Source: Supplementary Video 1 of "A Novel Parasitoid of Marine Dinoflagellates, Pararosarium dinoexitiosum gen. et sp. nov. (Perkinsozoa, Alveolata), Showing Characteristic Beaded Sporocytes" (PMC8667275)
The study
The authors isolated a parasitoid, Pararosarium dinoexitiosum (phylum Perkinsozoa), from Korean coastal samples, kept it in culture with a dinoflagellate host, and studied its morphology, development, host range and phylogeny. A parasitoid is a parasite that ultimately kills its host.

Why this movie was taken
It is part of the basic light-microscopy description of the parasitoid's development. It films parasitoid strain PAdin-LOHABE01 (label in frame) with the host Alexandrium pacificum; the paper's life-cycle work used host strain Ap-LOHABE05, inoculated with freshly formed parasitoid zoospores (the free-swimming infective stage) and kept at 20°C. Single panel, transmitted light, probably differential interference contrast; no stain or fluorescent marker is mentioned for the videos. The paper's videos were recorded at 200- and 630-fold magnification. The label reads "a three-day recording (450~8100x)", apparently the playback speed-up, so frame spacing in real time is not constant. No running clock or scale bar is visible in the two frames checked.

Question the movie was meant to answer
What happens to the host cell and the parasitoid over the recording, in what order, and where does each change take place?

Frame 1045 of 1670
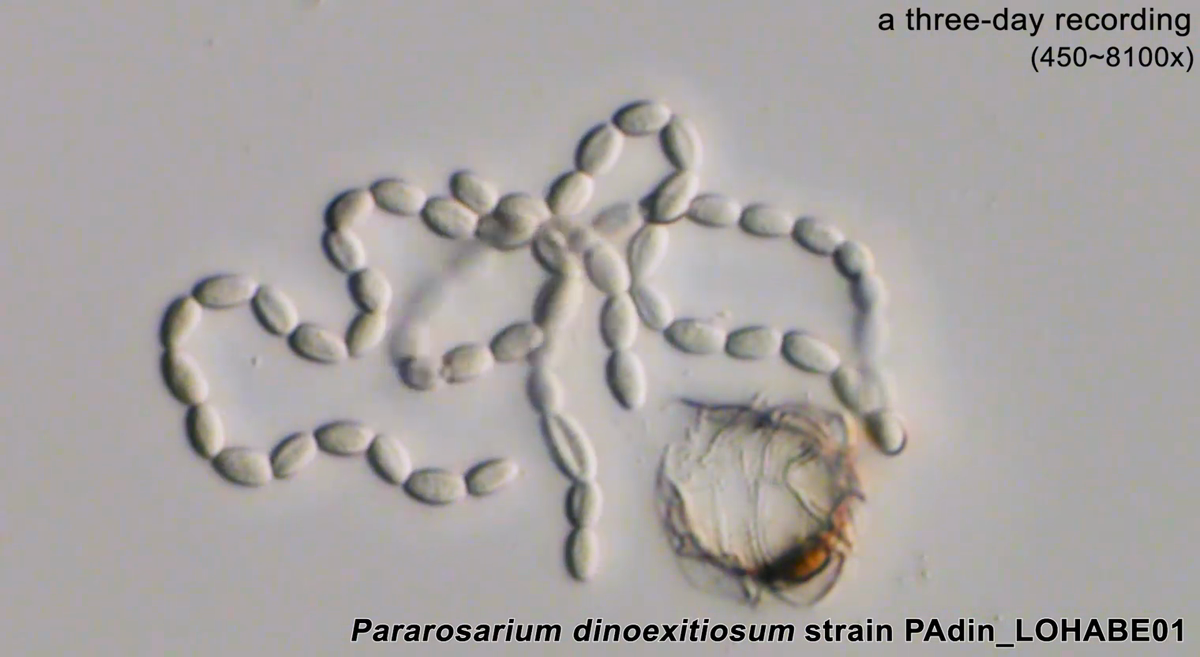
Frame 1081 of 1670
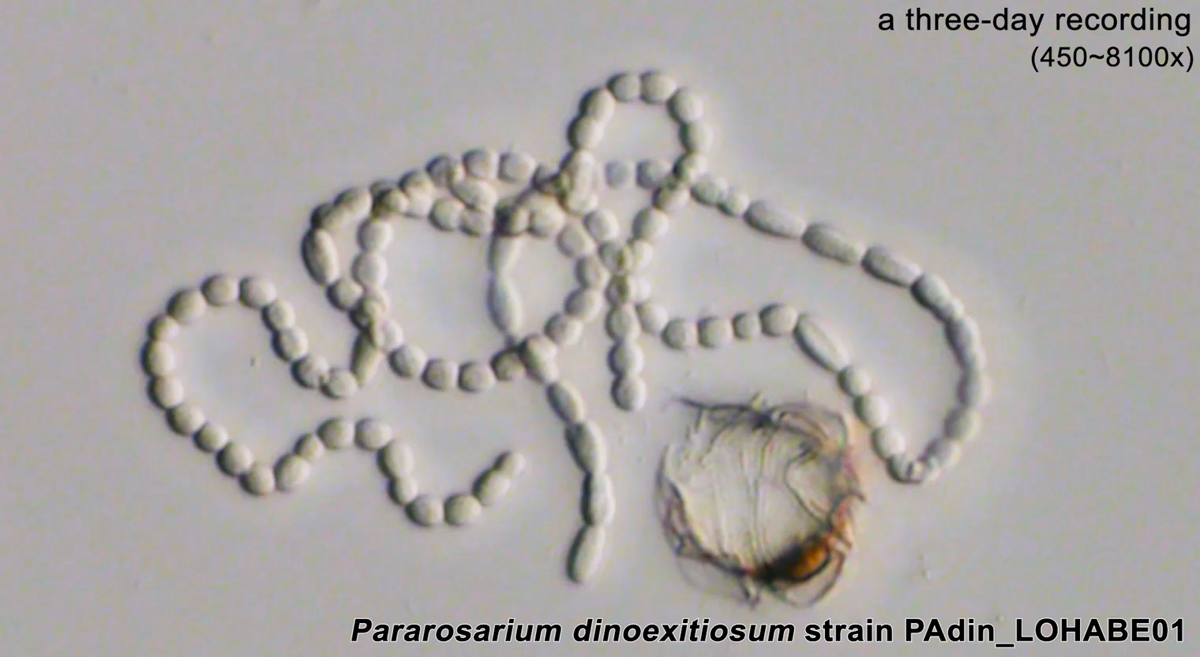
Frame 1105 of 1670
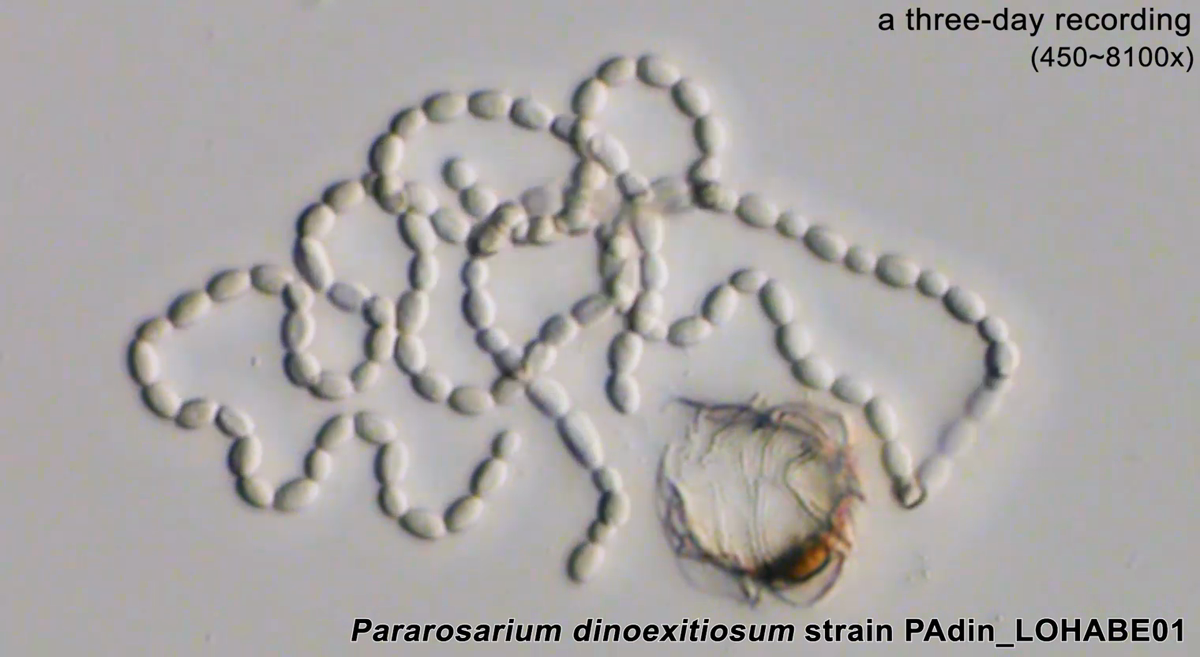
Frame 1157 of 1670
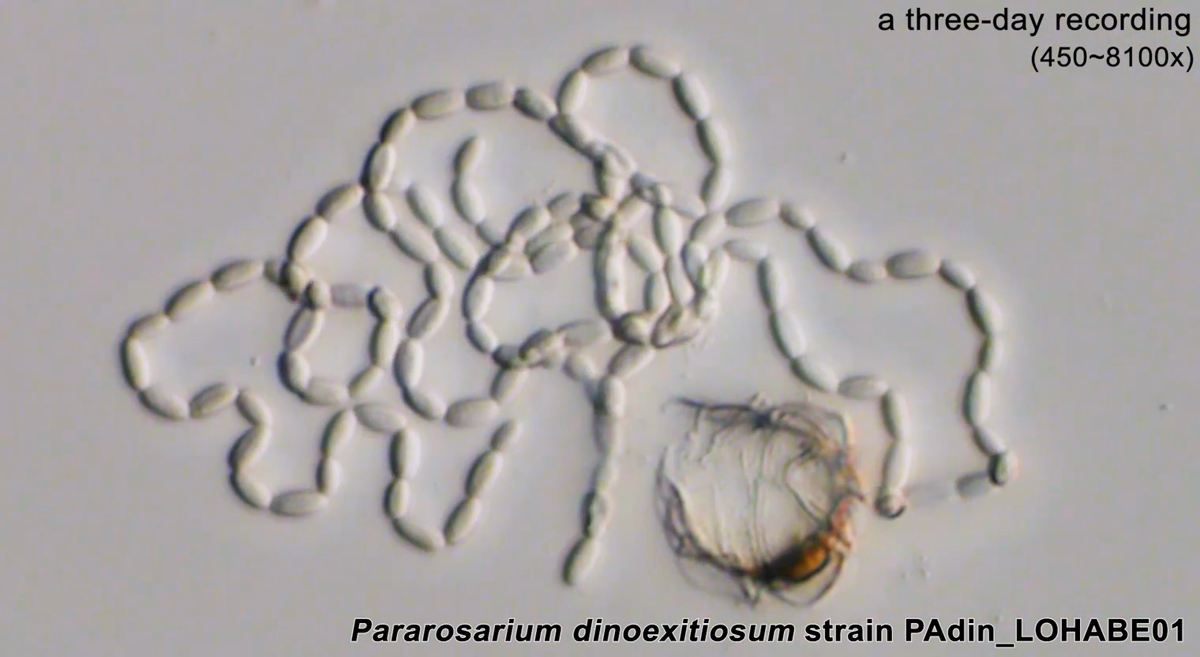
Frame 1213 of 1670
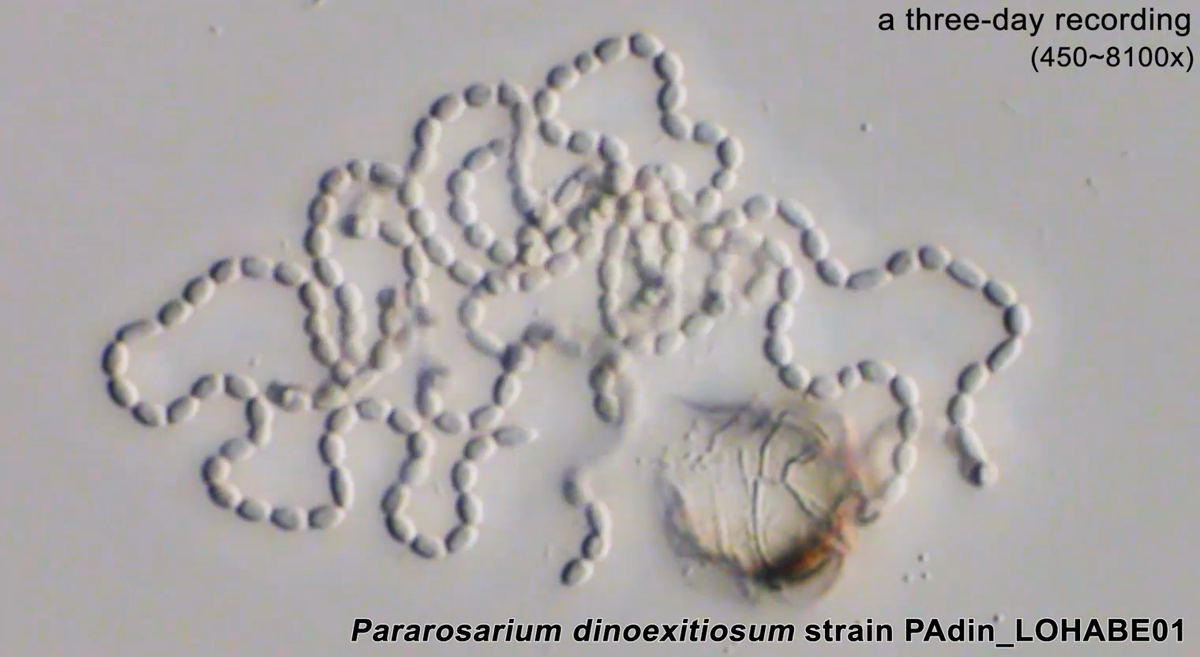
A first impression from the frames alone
An undersized terminal cell can be followed back to about the fifth round. Seen: the tip cell is already smaller than its neighbour at 1045–1049, a small tip cell is again present at 1157, 1213 and 1240, and at 1335 a small pair lies there before its neighbours' main eighth split. Earlier notes found that it skipped the main seventh round and then stopped. Inference: unequal fission at a strand end may arise early and set a size-dependent limit on division number. A terminal cell has only one tip contact, so lack of a neighbour is a rival cause of the delay.

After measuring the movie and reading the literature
Small cells in the chain skip one division
As this plankton-killing parasite cuts itself into a chain of cells, four undersized cells, one at the end and three in the middle of the chain, sat out a round in which their normal-sized neighbours divided, split later, and were not clearly seen to divide again.

What is missing comes first. My cell sizing was not blind to division time, I could not show that final cells are equal in size because the fits failed, and there is one chain in one movie.

The parasitoid leaves its host as one large cell and cuts itself into a chain. Dating each round in the movie gives nine, one more than the first reader's count.

The reported cell is real. The strand-end mother at 1045-1066 is smaller than its neighbour, though two interior mothers are about equally small. At 1081 it divides unequally. Its small daughter, T0, is the tip at 1157-1240: it sits out the eighth round, divides about 1291, and its pair stays undivided through the ninth. The 1045 cell and the later tip are thus mother and daughter, and the mother's other daughter divides on time.

The requested test separates size from position. Three interior small cells, T4, T8 and L, have neighbours on both sides and also miss the eighth round, dividing at 1273-1279. So 4 of 4 small cells miss it and 0 of 13 scored normal cells do, among them the opposite free tip, H0, which divides at 1189. Three of the four pairs clearly stay undivided through the ninth round; one of T4's daughters is partly hidden.

T0, T4 and T8 are the three smallest of 16 cells by hand, averaging 0.59 of the rest. Fits are less clean: on-time cells Lp1, T1 and T11 overlap the small range in one frame set each. Cell T12, nearly normal, is late, and among normal cells size does not significantly predict timing (p = 0.12).

The three timed small cells take 195-210 frames between divisions. Normal cells take 99-126 for that interval and 180-204 for their last. I infer that small cells enter the long final cycle early, rather than being delayed; the paper describes elongation before the last division, but flagella are not resolved here. A gradual effect of size on cycle length fits equally well, and unequal inheritance of some factor is untested.

The paper gives '8-9' divisions and links zoospore number to trophocyte volume, without mixed counts in one chain. Size-dependent division number is known in Chlamydomonas and longer cycles in smaller embryonic cells in C. elegans. This is a new case of a known kind: the first reader's size idea holds up provisionally, while a strand-end cause does not.

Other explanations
1. End position or lack of a neighbour: against, 3 interior small cells skip and 1 normal free tip does not. Only two original tips could be compared. Slight slowing at tips is not excluded (T0 is 12 frames later than T4, H0 about 6 later than its slowest typical strand-mate T1). 0.05 as main cause.
2. Tilt or focus artefact: T0 stays small over about 70 frames and has an independent timing phenotype; host remnant drift under 1 px between 1012 and 1339. Does affect the hanging arm, T12 and T4's daughters. 0.04.
3. Splice or playback-rate change: small and normal cells are compared over the same frames, and no obvious cut appears in the frame-difference trace in 1081-1340. It cannot explain the skip, but could distort comparison of early with late intervals. 0.02 for the skip.
4. Unequal inheritance of a cell-cycle factor or nucleus, with size a by-product: untested and not excluded; 0.15.
5. Sick cells: the small cells do divide, and T0's pair changes shape with the others; 0.03.
6. Gradual size-to-cycle-length scaling: intervals lengthen every round (about 51, 69, 102, 189 frames) and the small cells fit this as well as a discrete switch; about 0.5 within the favoured reading.

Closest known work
Nearest opened: PMC4841777 (passages, Chlamydomonas CDKG1): larger multiple-fission mothers divide more times, giving uniform daughters. Same principle; differs by comparing separate mothers and by having a mechanism.
- PMC4309120 (passages, C. elegans embryo): smaller cells have longer cycles, and equalising sisters makes division more synchronous. Same size-timing relation; differs in cell lineages, no saved terminal round described in what I read.
- PMC8667275 (opened, source): '8-9 divisions' and spore number by trophocyte volume; no per-cell data.
- PMC11151110 (passages, human 2-cell embryo): bigger blastomere divides first.
- PMC4558599 (passages, Monostroma): equal synchronous divisions, a contrast.
- PMC10723702 (passages, Plasmodium): starting volume correlates with progeny number, in shared cytoplasm.
- PMC10977881 (abstract only): size homeostasis in Chlamydomonas.
Left as new: sister cells of one perkinsozoan chain differing in division number according to size. No perkinsid paper measuring this turned up in checks, which cover only part of the literature.

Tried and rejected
Automatic DIC mask merged cells with haloes; dropped. First ellipse fits hugged dark flanks; repeated over five frames with hand ellipses beside them. Fits remain unreliable for single cells (T0 at 1159: 4,500 fit vs 9,400 hand), so hand values lead and both are given. Final cell size at 1375 failed for the same reason: T0's two daughters gave 4,700 and 2,200, neighbours 2,100-4,700. r7 size-timing was suggestive only (p = 0.07). The noise test (99% of resamples below ratio 0.8) covers random error, not observer bias. Small inner cells H1, H3 of the hanging arm and the right-hand ends overlap or leave focus and were not scored, so they could hold exceptions. Real time is not given because the playback rate per segment is unstated.

